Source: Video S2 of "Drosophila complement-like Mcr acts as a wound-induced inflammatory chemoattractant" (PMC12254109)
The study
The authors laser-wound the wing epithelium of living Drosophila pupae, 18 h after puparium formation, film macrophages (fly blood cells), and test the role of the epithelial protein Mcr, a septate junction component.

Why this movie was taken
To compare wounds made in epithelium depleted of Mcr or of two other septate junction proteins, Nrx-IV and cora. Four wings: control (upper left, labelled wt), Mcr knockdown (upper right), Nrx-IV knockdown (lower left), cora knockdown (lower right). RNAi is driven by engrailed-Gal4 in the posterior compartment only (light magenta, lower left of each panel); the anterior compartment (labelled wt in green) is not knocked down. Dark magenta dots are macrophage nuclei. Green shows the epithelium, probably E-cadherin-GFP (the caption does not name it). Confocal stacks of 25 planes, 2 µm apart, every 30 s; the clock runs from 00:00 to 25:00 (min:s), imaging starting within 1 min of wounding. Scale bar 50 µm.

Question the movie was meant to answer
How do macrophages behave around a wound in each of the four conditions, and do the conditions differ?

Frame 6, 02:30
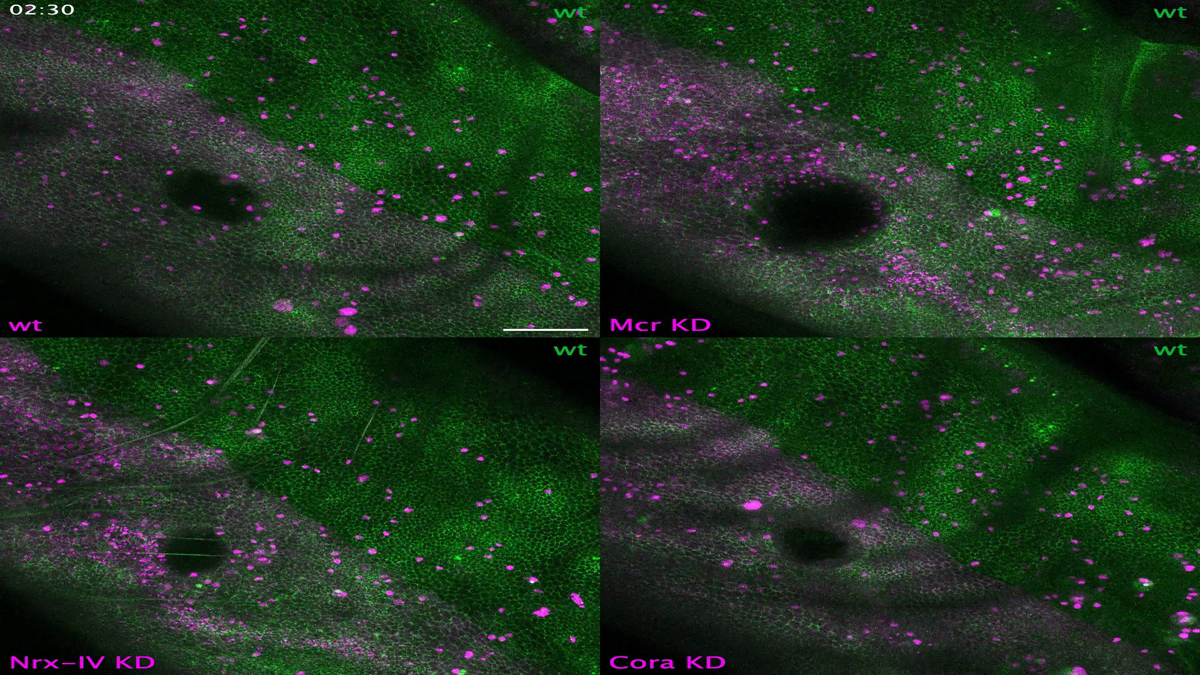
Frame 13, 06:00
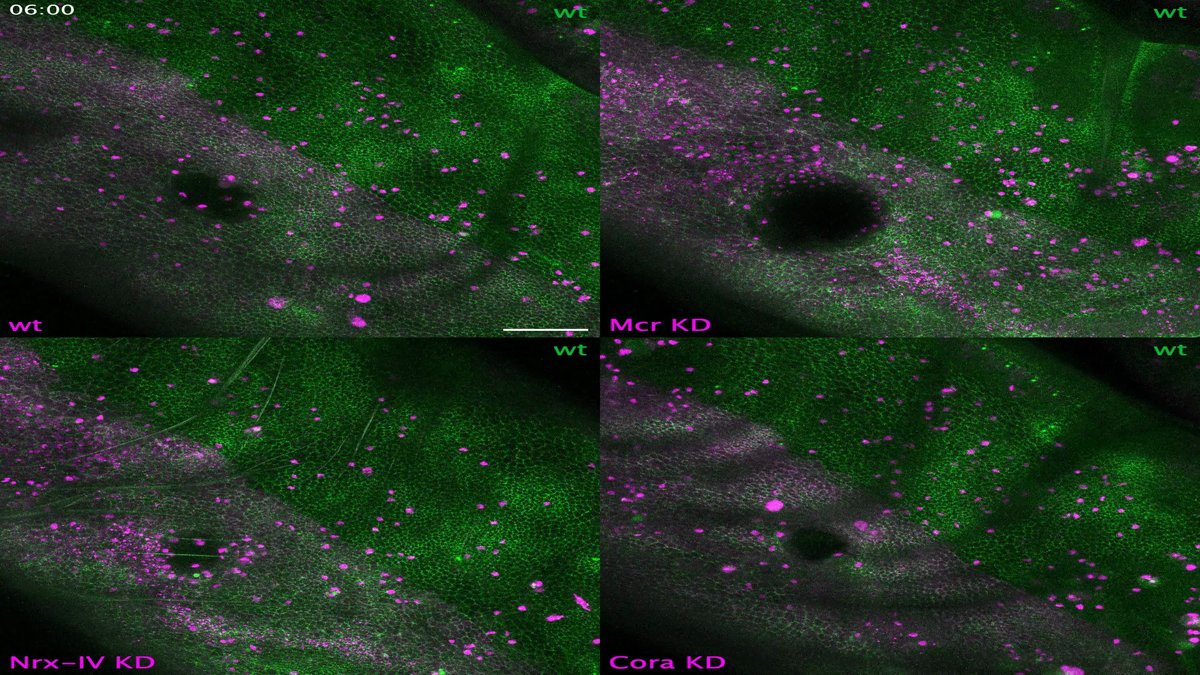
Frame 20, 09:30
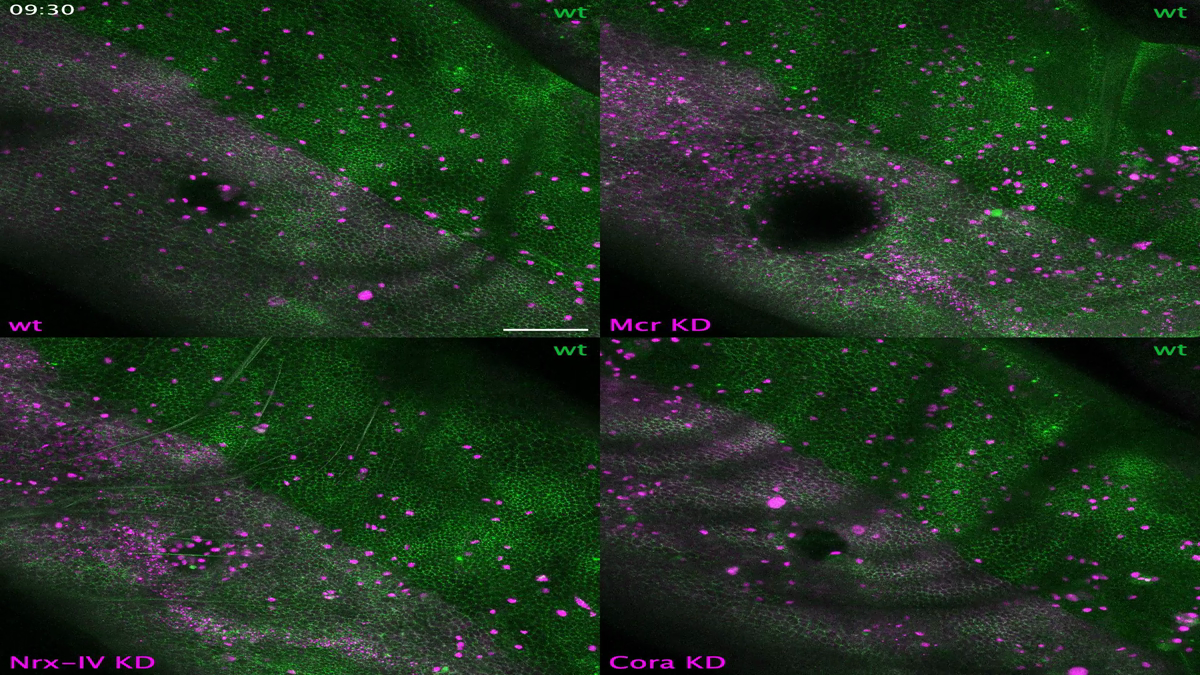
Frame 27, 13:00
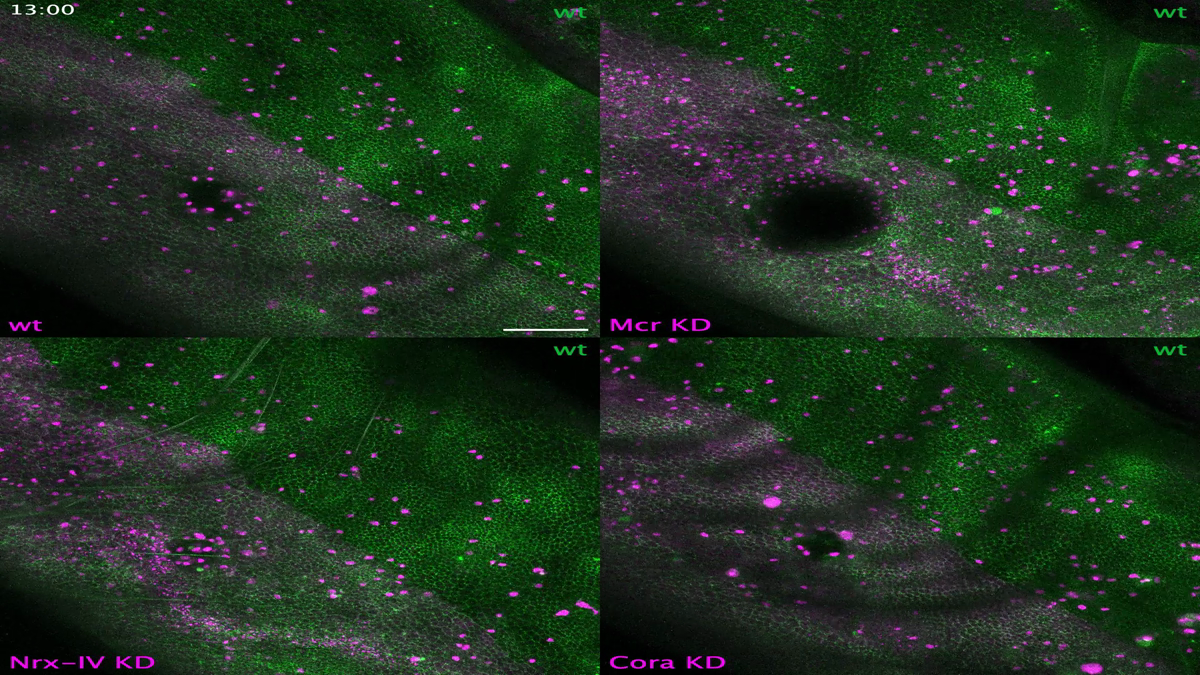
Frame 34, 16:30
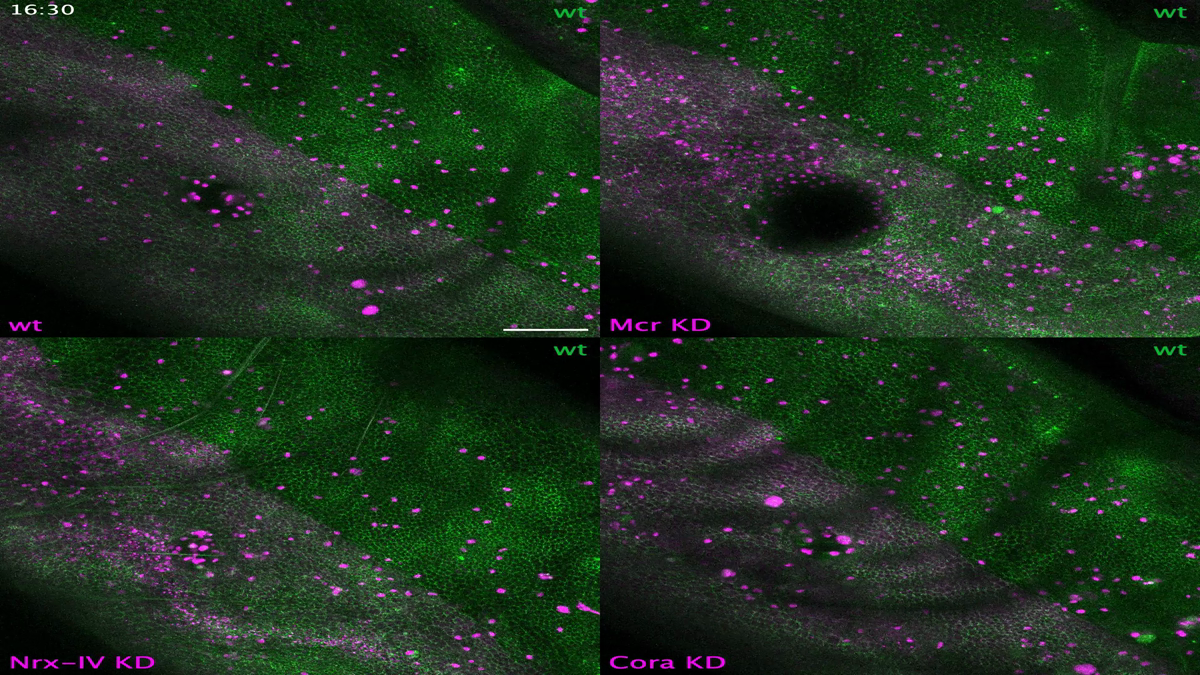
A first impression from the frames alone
Macrophages near the Mcr wound stay motile but do not turn toward it, even though the Cora wing starts with a similarly thin local supply and recruits. Nuclei in the Mcr wing keep changing position, so they are not paralysed, yet the gap stays empty to 25:00. The RNAi is in the posterior epithelium and not in the macrophages, so the simplest inference is a missing or unreadable cue from the epithelium. Cora and Nrx-IV recruitment argues against general junction leakage as the cause. Alternatives are a repulsive or non-adhesive edge, a physical barrier, or macrophages already occupied with debris elsewhere in the compartment.

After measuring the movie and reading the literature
Macrophages largely ignore wounds lacking Mcr
In the one Mcr-depleted wing of this movie, nearby blood cells keep moving but fewer reach the wound edge and none enters, although some still drift towards it; the paper already measures this failure and explains it as loss of an attractant.

Macrophages reach epithelial wounds by following cues from damaged epithelium. The first reader proposed that near an Mcr-depleted wound they move but do not turn, and that recruitment in the similarly supplied cora wing argues against junction leakage.

The test that went against the wording comes first. Of 42 mobile nuclei starting 5-50 µm from the Mcr edge, 21 ended nearer by more than 5 µm and 9 farther. With tissue flow removed, an inward bias remains, 0.30 [-0.01,0.54] early and 0.35 [0.20,0.51] later. Fig 2B of the paper also shows a reduced, non-zero bias.

Recruitment is nevertheless impaired. Only 7 of 42 Mcr cells reached within 10 µm of the edge, against 15 of 33 in wild type, 38 of 80 in Nrx-IV and 20 of 45 in cora. Inward speed is lower; the difference from wild type just touches zero. The starting supply near the edge is similar in Mcr and cora, 7 and 11. These are single wings, and cells in one wing are not independent. A second Mcr wing, mmc2, stays empty. In the half-wound of mmc5 the wild-type side responds more strongly early, with overlapping intervals, and not clearly so later.

The reader's refuting outcome, inward movement that stops at a barrier, is partly met. All 7 Mcr arrivals stopped at the edge, while 30 of 73 arrivals in the other wings crossed the original outline. But the other wounds close: measured against the hole as it stands, cora also has no entries. The Mcr wound stays open, so entry alone cannot separate a missing cue from an altered edge. Nor can distance, since at 50-100 µm Mcr is no worse than Nrx-IV or cora. The reduced number of arrivals is what favours a weakened cue.

That Mcr is the attractant is not shown by this movie. It rests on the paper's two-wound choice, misexpression and macrophage-specific knockdown. Junction failure in general is unlikely, because Nrx-IV and cora recruit; their knockdown strength is not shown here.

The paper reports the finding, plots it for this experiment (Fig S2C-D) and runs the wild-type-wound test in other wings. The result is therefore already in print. The undiscussed remainder is the residual approach and the non-closing wound, seen in two of two wholly posterior Mcr wounds but not in the half-wound, with cause untested.

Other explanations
1. Altered, non-closing or blocking edge: about 0.3 as contributor, 0.1 as sole cause. FOR: this is the first reader's own refuting outcome, inward bias that stops at a barrier. 7 of 7 Mcr arrivals stopped; elsewhere 30 of 73 arrivals crossed the original outline (Fisher p 0.04 pooled; 0.02 wt, 0.03 cora, 0.16 Nrx-IV). In mmc2 cells sit at an edge that widens. AGAINST: fewer cells arrive at all (7/42), which an edge block does not predict; crossing is inflated where wounds close, and against the current hole cora also has 0 entries; cells prefer a wild-type wound (Fig 4, S5A). Distance does not separate this rival from a lost cue.
2. General junction failure: about 0.05. AGAINST: Nrx-IV 38/80 and cora 20/45 reach the edge. Knockdown strength in these wings is not shown; the paper cites validated reagents.
3. Debris pre-occupation or slow cells: about 0.15 as contributor. FOR: static dots, lower speed. AGAINST: Nrx-IV has dense dots too and recruits; unwounded Mcr wings are normal in Fig S1.
4. Thin supply: about 0.05. AGAINST: 42 tracked starters at 5-50 µm in Mcr, 45 in cora.
5. Larger or deeper injury: about 0.15 as contributor. FOR: initial area 1.7 times wt. Not testable here.

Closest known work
PMC12254109 (source, opened): the same result, wings and interpretation. Left over: the residual near-edge approach and the non-closing wound are pictured or plotted but not discussed.
PMC9553006 (opened): Mcr, Nrx-IV and cora mutants slow or arrest embryonic dorsal closure, and it cites Carvalho et al. 2018 (not opened) for poor wound healing in septate-junction mutants. Same: junction loss impairs sealing. Differs: no macrophages, and all three genes act alike, whereas in this movie only Mcr stays open.
PMC3629559 (opened): epithelial DUOX and H2O2 gate hemocyte recruitment in embryos. Same: an epithelial cue. Differs: gene and tissue.

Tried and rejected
My earlier argument that a 50-100 µm deficit excludes an edge effect: withdrawn, Nrx-IV and cora show none or less inward movement there. Entry into the original outline as proof of entry: qualified, cora has 0 in the current hole. Counting all dots as macrophages: rejected. Uncorrected mmc5 bias: rejected, false centres gave as much far away; corrected in a check with a coarse grid. mmc4 as replicate and mmc6 as two-wound movie: rejected. The needed second wound in this same wing cannot be run; mmc5 and the paper's Fig 4 are the substitutes.

